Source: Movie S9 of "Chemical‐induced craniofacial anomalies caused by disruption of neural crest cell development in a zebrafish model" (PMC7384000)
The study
The authors expose wild-type zebrafish embryos (RIKEN WT) to 12 chemicals known to be teratogens in mammals, and examine the head skeleton, eyes, otic vesicles, heart and gene expression. Embryos are removed from the chorion and kept in the chemical, in E3 medium, from 4 hours post fertilization (hpf), with the solution replaced daily.

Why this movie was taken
It is one of a set of heart movies, one per treatment plus controls. This embryo was treated with hydroxyurea (HU; 1 mM, dissolved in water). The hearts were examined at 72 hpf; the embryos were embedded in 3% methylcellulose and recorded under a stereomicroscope (details given for the control, Movie S1, and presumably the same here). It is a single bright-field view of a live embryo, with no fluorescent marker or stain. The zebrafish heart has one atrium and one ventricle; the authors measured heart size and counted beats in a 10-second window from such movies. No clock, scale bar or labels are printed, and frame interval and scale are not stated. Many frames in the file are repeats.

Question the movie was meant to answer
What do the size, shape and beating of the heart look like in an embryo treated with hydroxyurea, for comparison with the untreated control?

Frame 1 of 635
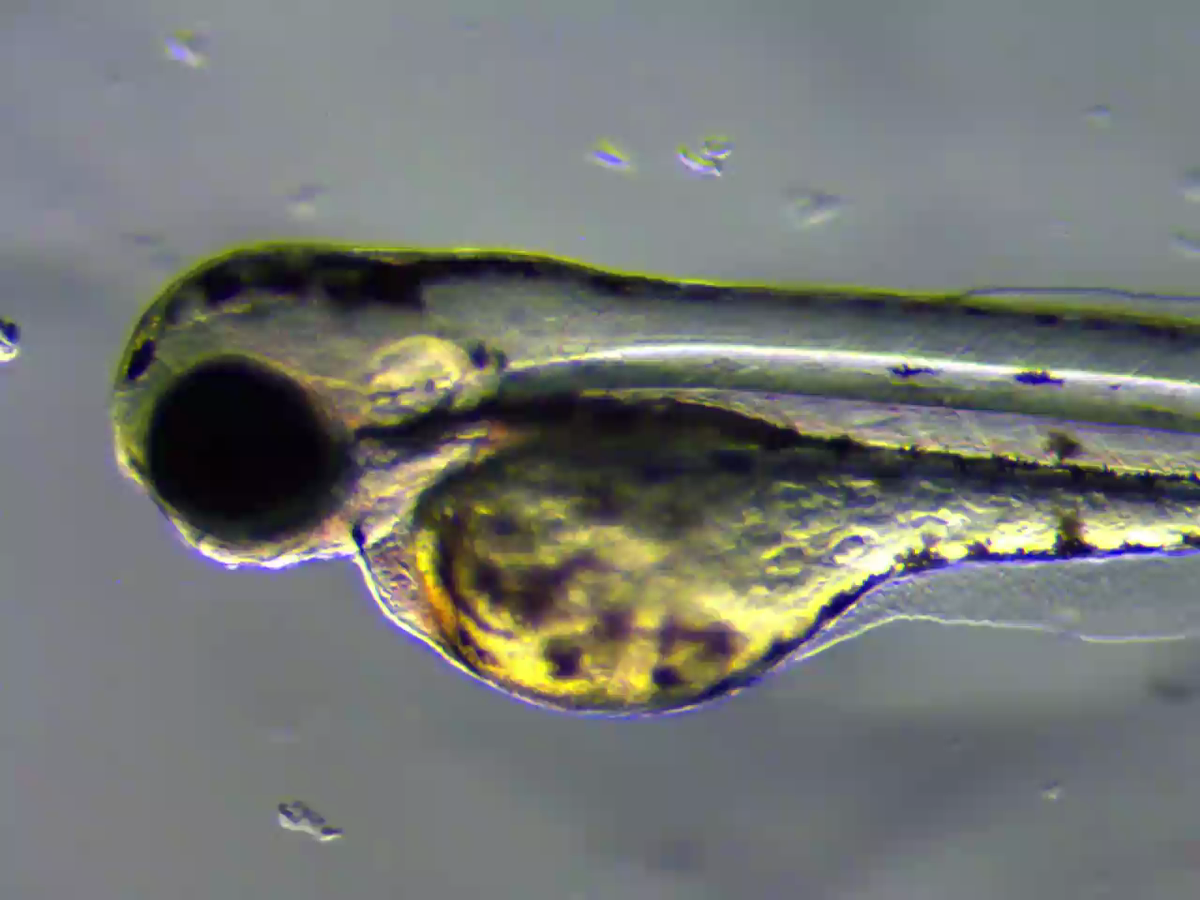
This is a zebrafish embryo about three days old, whose heart lies in the pericardial cavity between the lower head and the front of the yolk. Blood draining over the yolk enters the thin-walled atrium, which fills the more muscular ventricle; the ventricle ejects it through the outflow tract toward the gill arches and body. Pacemaker cells at the inflow start each beat, and a delay at the atrioventricular canal makes the chambers contract in turn.

Hydroxyurea inhibits ribonucleotide reductase, starving dividing cells of deoxynucleotides and stalling DNA replication. Exposure since 4 hpf could therefore limit the progenitors that build the heart and head; the movie tests whether the heart is still well formed and pumping.

The embryo has a straight trunk and notochord, a heavily pigmented eye and a distinct otic vesicle, so its basic body plan has formed. The jaw does not project beyond the eye, but it does not in the control movie either. What differs is that the yolk sits close behind the eye, leaving a much shorter gill-arch region than in the control. The heart is therefore held in a narrow wedge in front of the yolk, without gross swelling, instead of lying below a long pharynx. This could be poor growth or delayed development. The head end of the wedge holds a broad, faint haemoglobin tint, so a chamber there is probably filled; the orange band on the yolk may be mostly yolk itself. One frame cannot show beating.

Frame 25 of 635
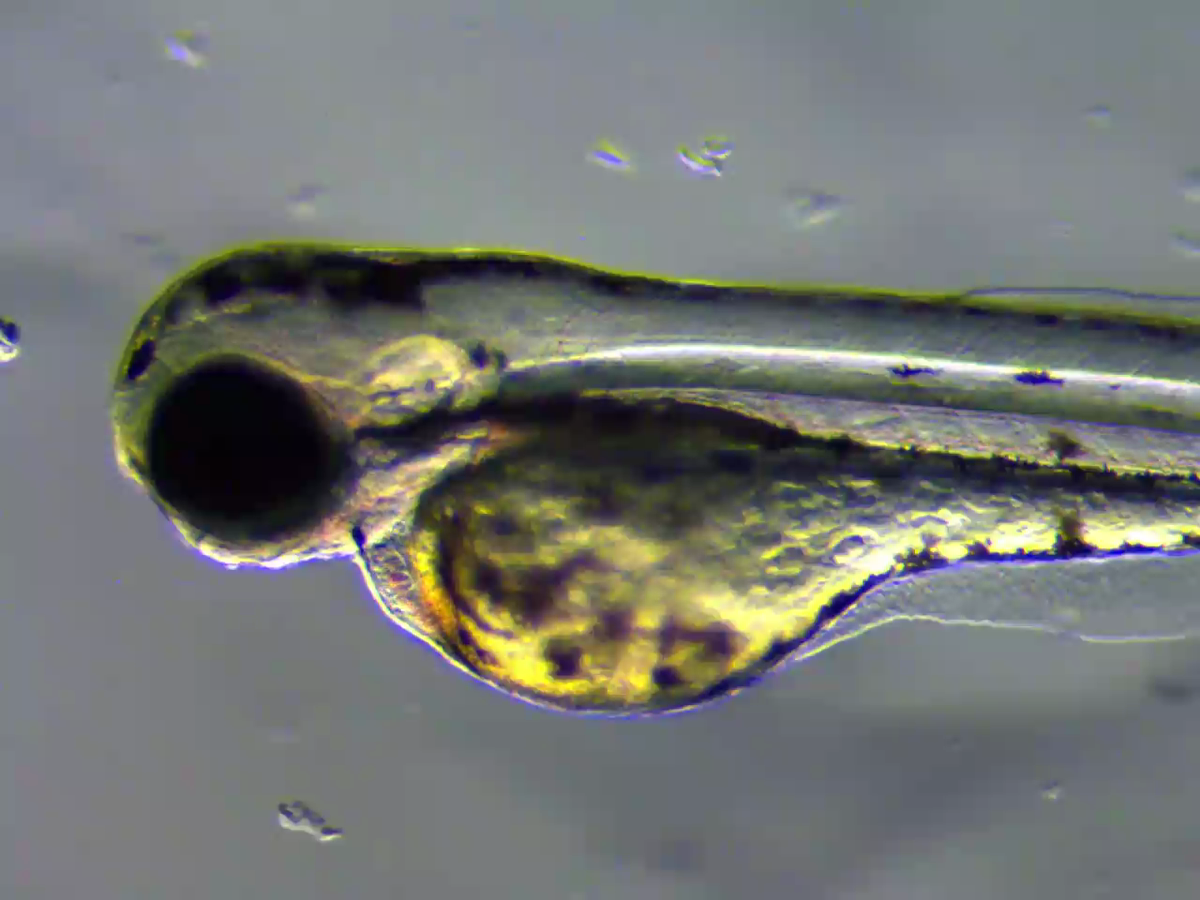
The heart is beating: the chamber next to the lower head empties while the eye, ear and trunk stay still, so the movement comes from the myocardium rather than from the embryo shifting. At the start this chamber holds a broad haemoglobin tint. Over the first few frames the tint leaves, and wall-like lines appear where the lumen was, as expected when a muscular chamber closes and ejects. At the same time a faint tint gathers at the other end of the heart, toward the belly, between the yolk and the pericardial wall. The simplest explanation is that the ventricle lies next to the head and has just contracted, while the atrium lies at the belly end and is filling again. A small dark patch of blood remains between the two, probably near the atrioventricular canal.

The heart then looks still for the rest of the interval only because the file repeats the same picture, so this is not a pause in the beat. Hydroxyurea has not prevented functional cardiomyocytes from forming, but one contraction gives no rate.

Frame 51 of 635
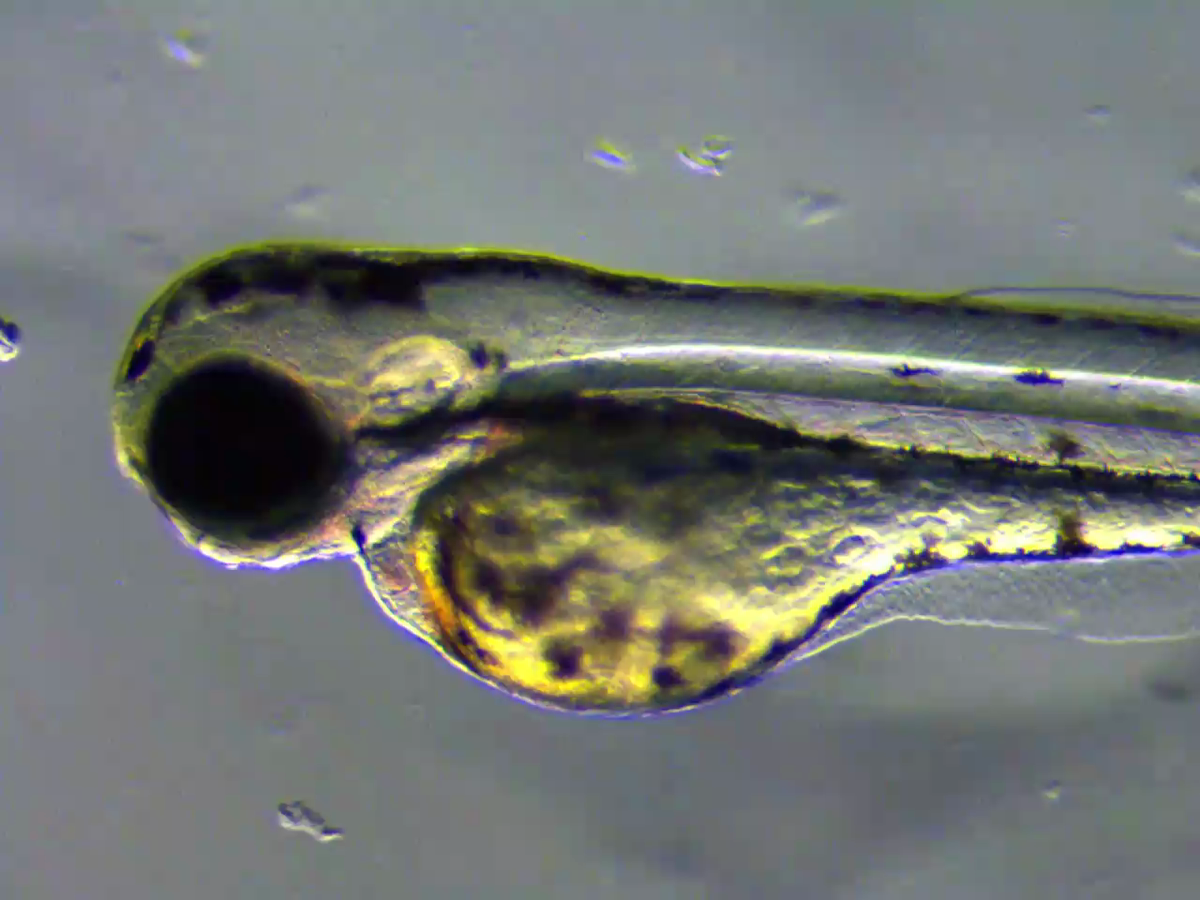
The ventricle fills, ejects and begins to fill again, so the first contraction was part of a rhythm. Just after the interval begins, the chamber next to the head is rounded and blood-tinted; the tint spreads through it, then leaves abruptly, and wall-like lines show. Meanwhile the belly end of the heart, the presumed atrium, gains tint. Next a compact, strongly tinted patch appears in the middle of the heart just as the belly end loses its blood, and by the current frame this patch is spreading into the ventricle. Loss at one end with gain in the middle fits the atrium contracting and pushing erythrocytes through the atrioventricular canal. A single twitch could not produce this sequence.

The pericardial wall and yolk edge hardly shift and the cavity is not swollen. That argues against severe fluid build-up from circulatory failure, though not against a smaller or weaker heart. The chambers lie almost in line, the ventricle toward the head and the atrium toward the belly.

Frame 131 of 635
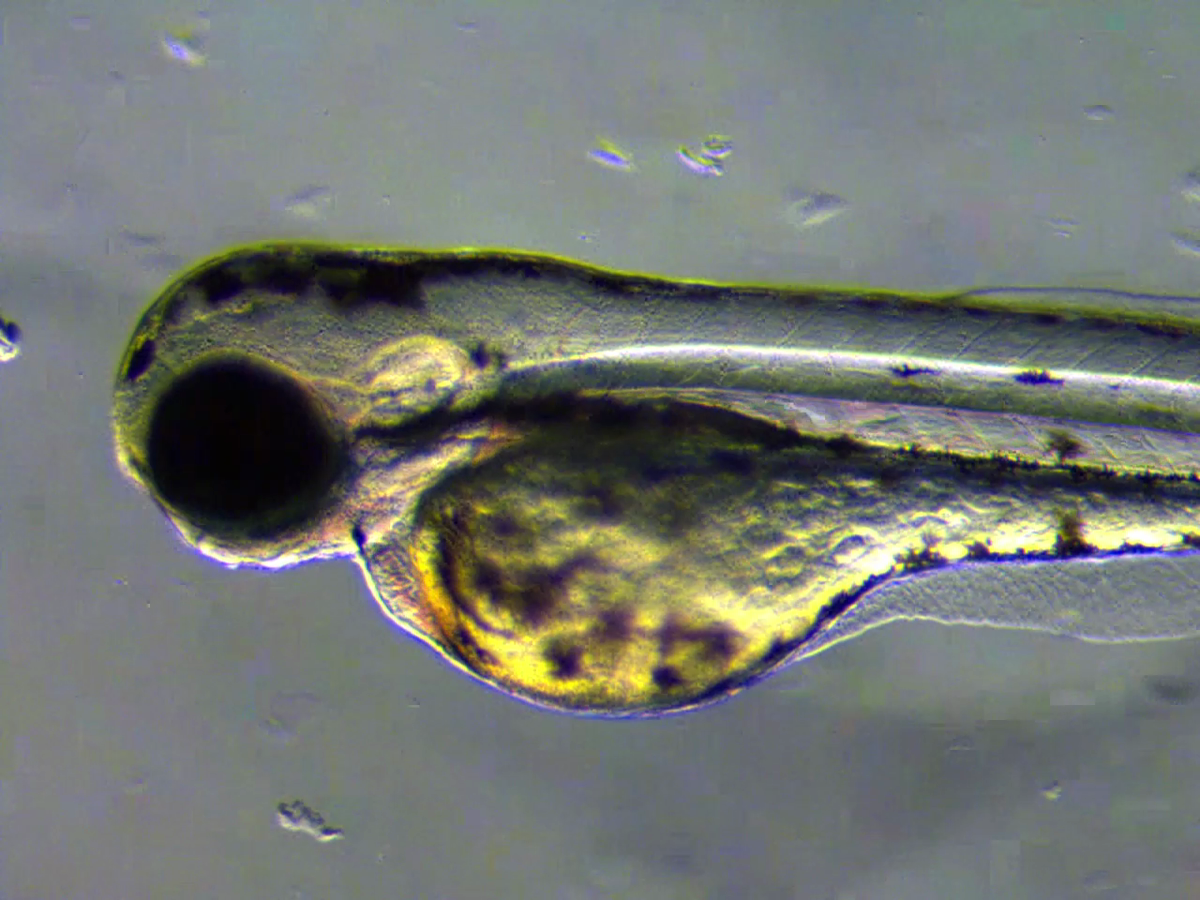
The heart keeps cycling, so the contractions are sustained: the ventricle ejects three times and is emptying for a fourth time at the current frame. Each time, a compact, strongly tinted patch forms in the middle of the heart, spreads into a broad, weaker tint filling the chamber next to the head, and then disappears. The belly end of the heart does the opposite: it gains blood while the ventricle is pale, loses it when the compact patch appears, and is gaining blood again now. That fits the atrium refilling while the ventricle contracts, and then delivering its blood through the atrioventricular canal. The yolk band does not report this, because most of its colour is fixed.

The recurring tint implies that haemoglobin-bearing erythrocytes formed despite hydroxyurea. Their primitive progenitors probably divided enough before or during exposure, although their number may still be reduced. The unswollen pericardium and unchanged body do not prove normal output: zebrafish embryos can survive for several days without a circulation (PMC7554775), so a weak heart can be tolerated.

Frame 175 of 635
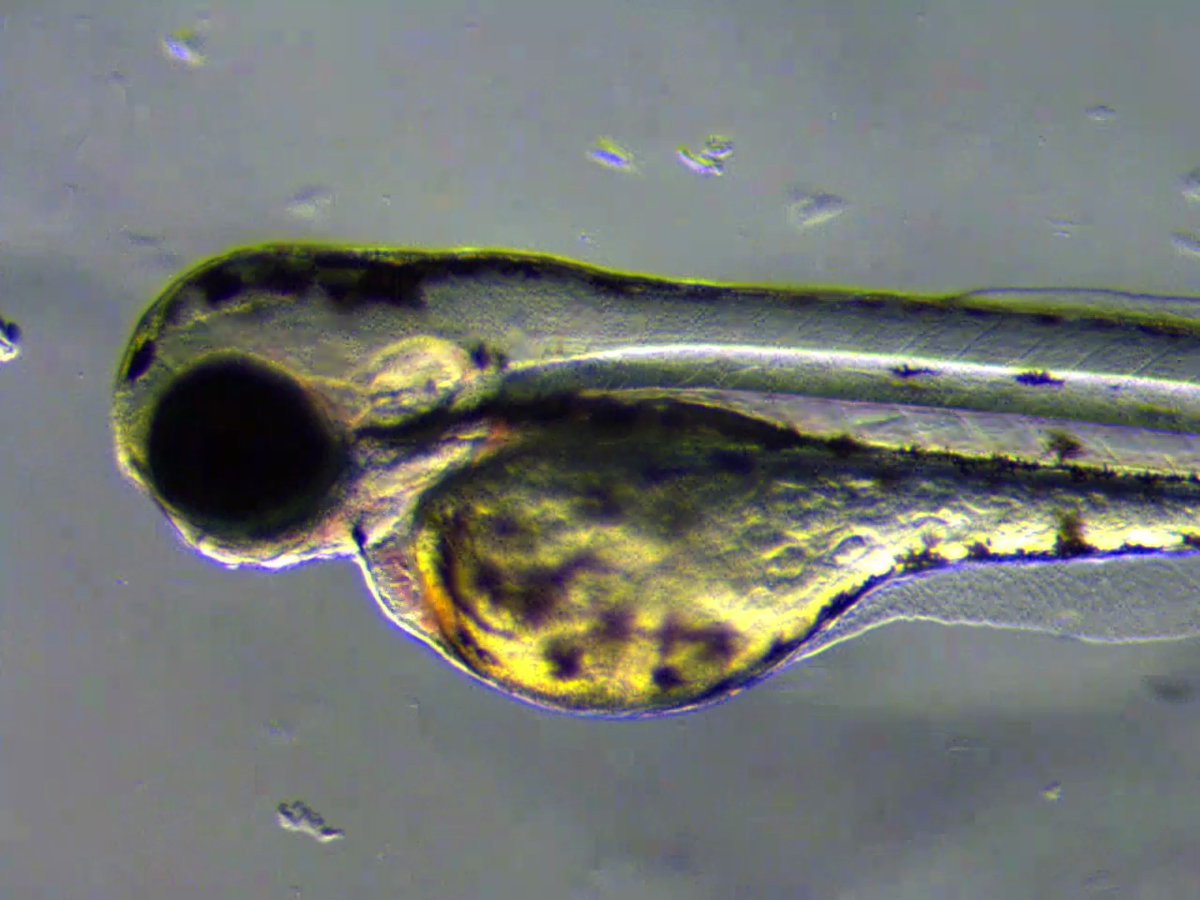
The heart completes two similar filling episodes, so the contractions seem regular as well as sustained. From a pale state crossed by wall-like lines, a compact tinted centre appears in the middle of the heart, spreads into a broader, more diffuse tint through the ventricle, and is lost; the compact centre then returns and spreads again by the current frame. Erythrocytes probably enter as a concentrated stream through the atrioventricular canal and disperse as the relaxing wall widens the lumen, before contraction expels them. A closing wall crowding residual blood is less likely, since in both beats the compact stage comes before the broad one.

The belly end of the heart darkens with blood while the ventricle is pale and clears as the compact centre strengthens. Atrium and ventricle thus hold blood in alternation, as working atrioventricular conduction would give. The repeated sequence, followed through both beats without a gap, argues against gross arrhythmia here. The pericardium remains unswollen.

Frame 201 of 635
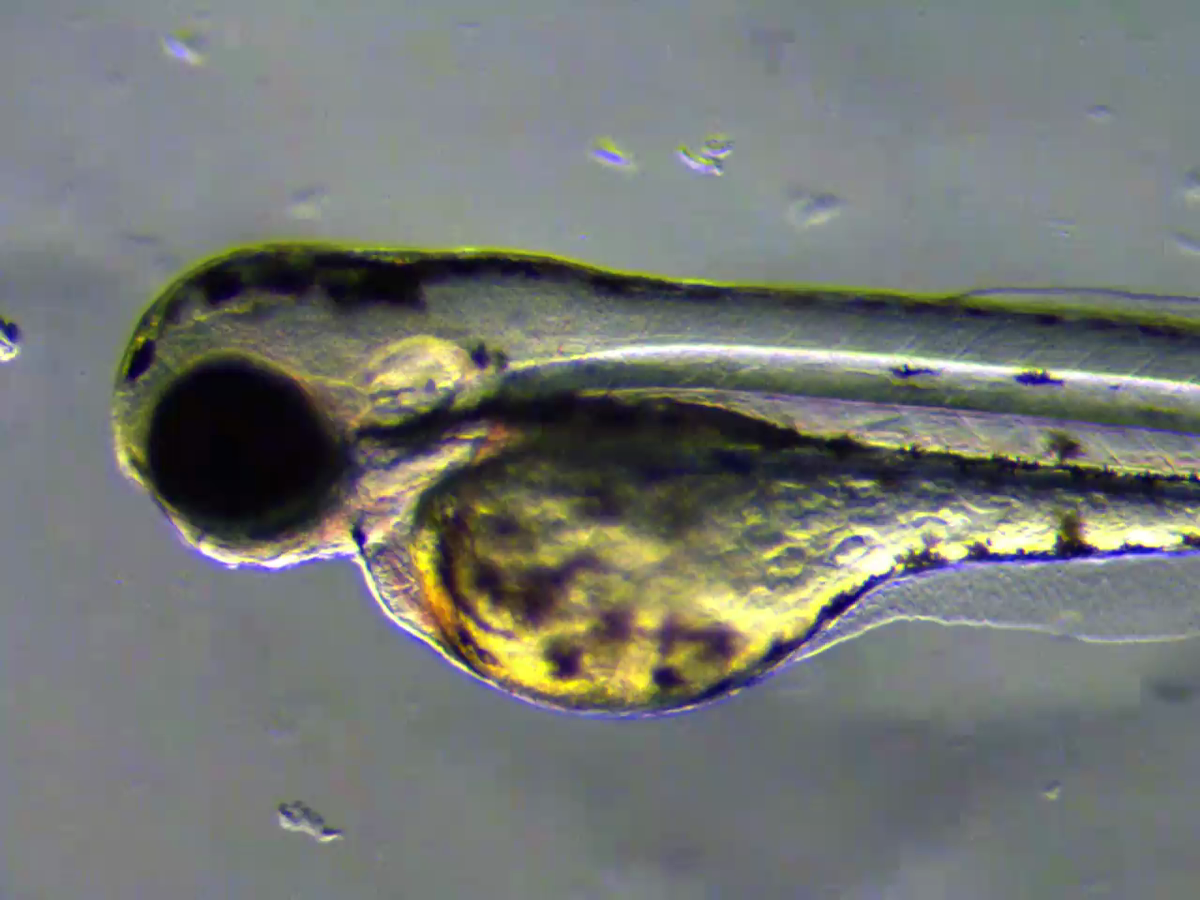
The ventricle empties, refills and is starting to empty again, while the atrium fills and empties in the opposite phase. The ventricle's broad tint fades first, leaving lines that are probably myocardium folded around a nearly closed lumen. A compact, strongly tinted centre then builds in the middle of the heart, spreads into a broad pool next to the head, and by the current frame is thinning as contraction begins. The belly end of the heart is tinted while the ventricle is pale and clears while the ventricle fills. This repeat strengthens the case for alternating chambers and working atrioventricular conduction. The band on the yolk changes little and is, if anything, deepest when the ventricle beside it is full, so it is not a guide to the atrium.

The order is again compact, then broad, then pale, as expected for inflow that disperses. Hydroxyurea targets DNA synthesis rather than the calcium-driven contraction of cardiomyocytes, so differentiated muscle would be expected to keep beating even if earlier proliferation left fewer cells. Cell number cannot be judged here.

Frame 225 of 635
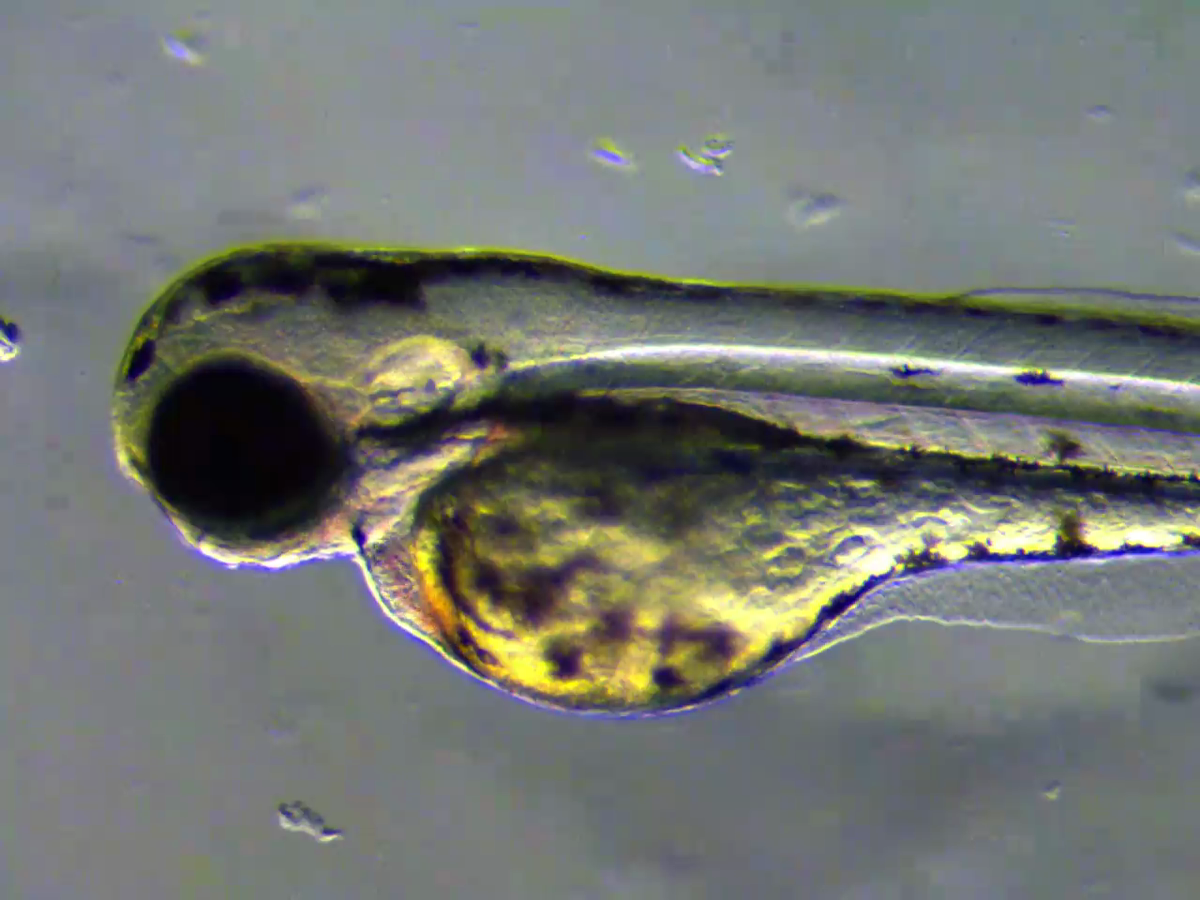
The ventricle finishes the emptying seen in the last note and goes through one complete filling, and is full now. Its lumen is pale and crossed by wall-like lines at first. A compact, strongly tinted centre then builds in the middle of the heart, and within a few frames breaks up as blood spreads into a widening chamber next to the head. The centre looks paler at that point because the same erythrocytes occupy a larger, thinner pool, not because they have been ejected. The broad tint then shifts toward the head end, where the outflow tract should leave.

The presumed atrium at the belly end is tinted while the ventricle is pale and clears as the compact centre peaks, so its contraction probably drives this filling. The movement of blood is therefore from belly end to head end in each beat. The pericardial outline is almost unchanged, so this embryo's heart keeps moving blood without visible fluid build-up.

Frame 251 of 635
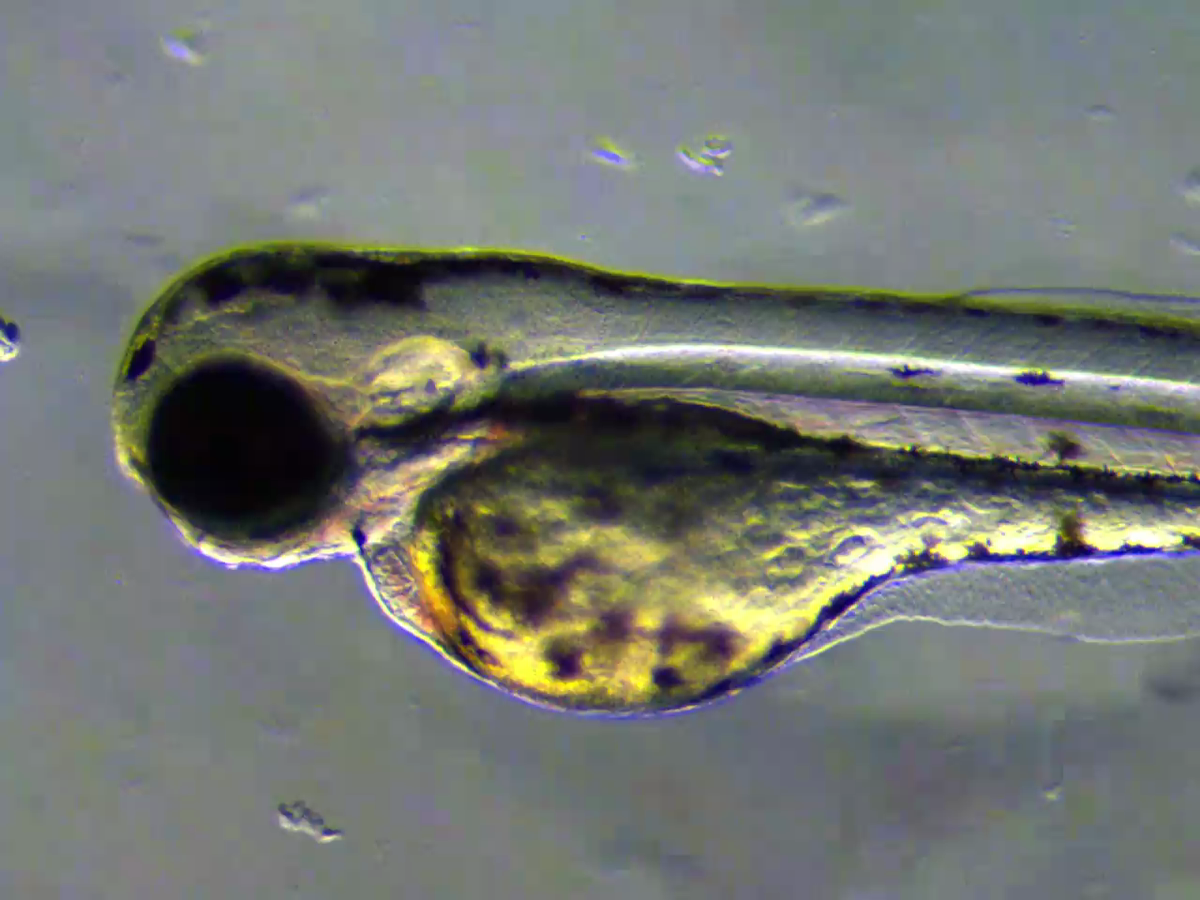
The ventricle passes through another full beat and has just emptied. Its broad tint clears first and the lines of folded wall return. A compact centre, the most strongly tinted so far, then appears in the middle of the heart and spreads through the chamber next to the head, where it is broad and clear before it vanishes within a few frames, leaving the pale chamber seen now. Because the tint depends on how much haemoglobin the light crosses, the pale state suggests that contraction clears most erythrocytes from the lumen, although the outlines are too indistinct to measure an ejection fraction.

The presumed atrium at the belly end is well filled just before the compact centre peaks, clears as blood spreads into the ventricle, and is tinted again now that the ventricle is pale. This cycle therefore supports atrioventricular alternation fully, and again shows concentrated inflow that disperses before ejection. The pericardium stays unswollen.

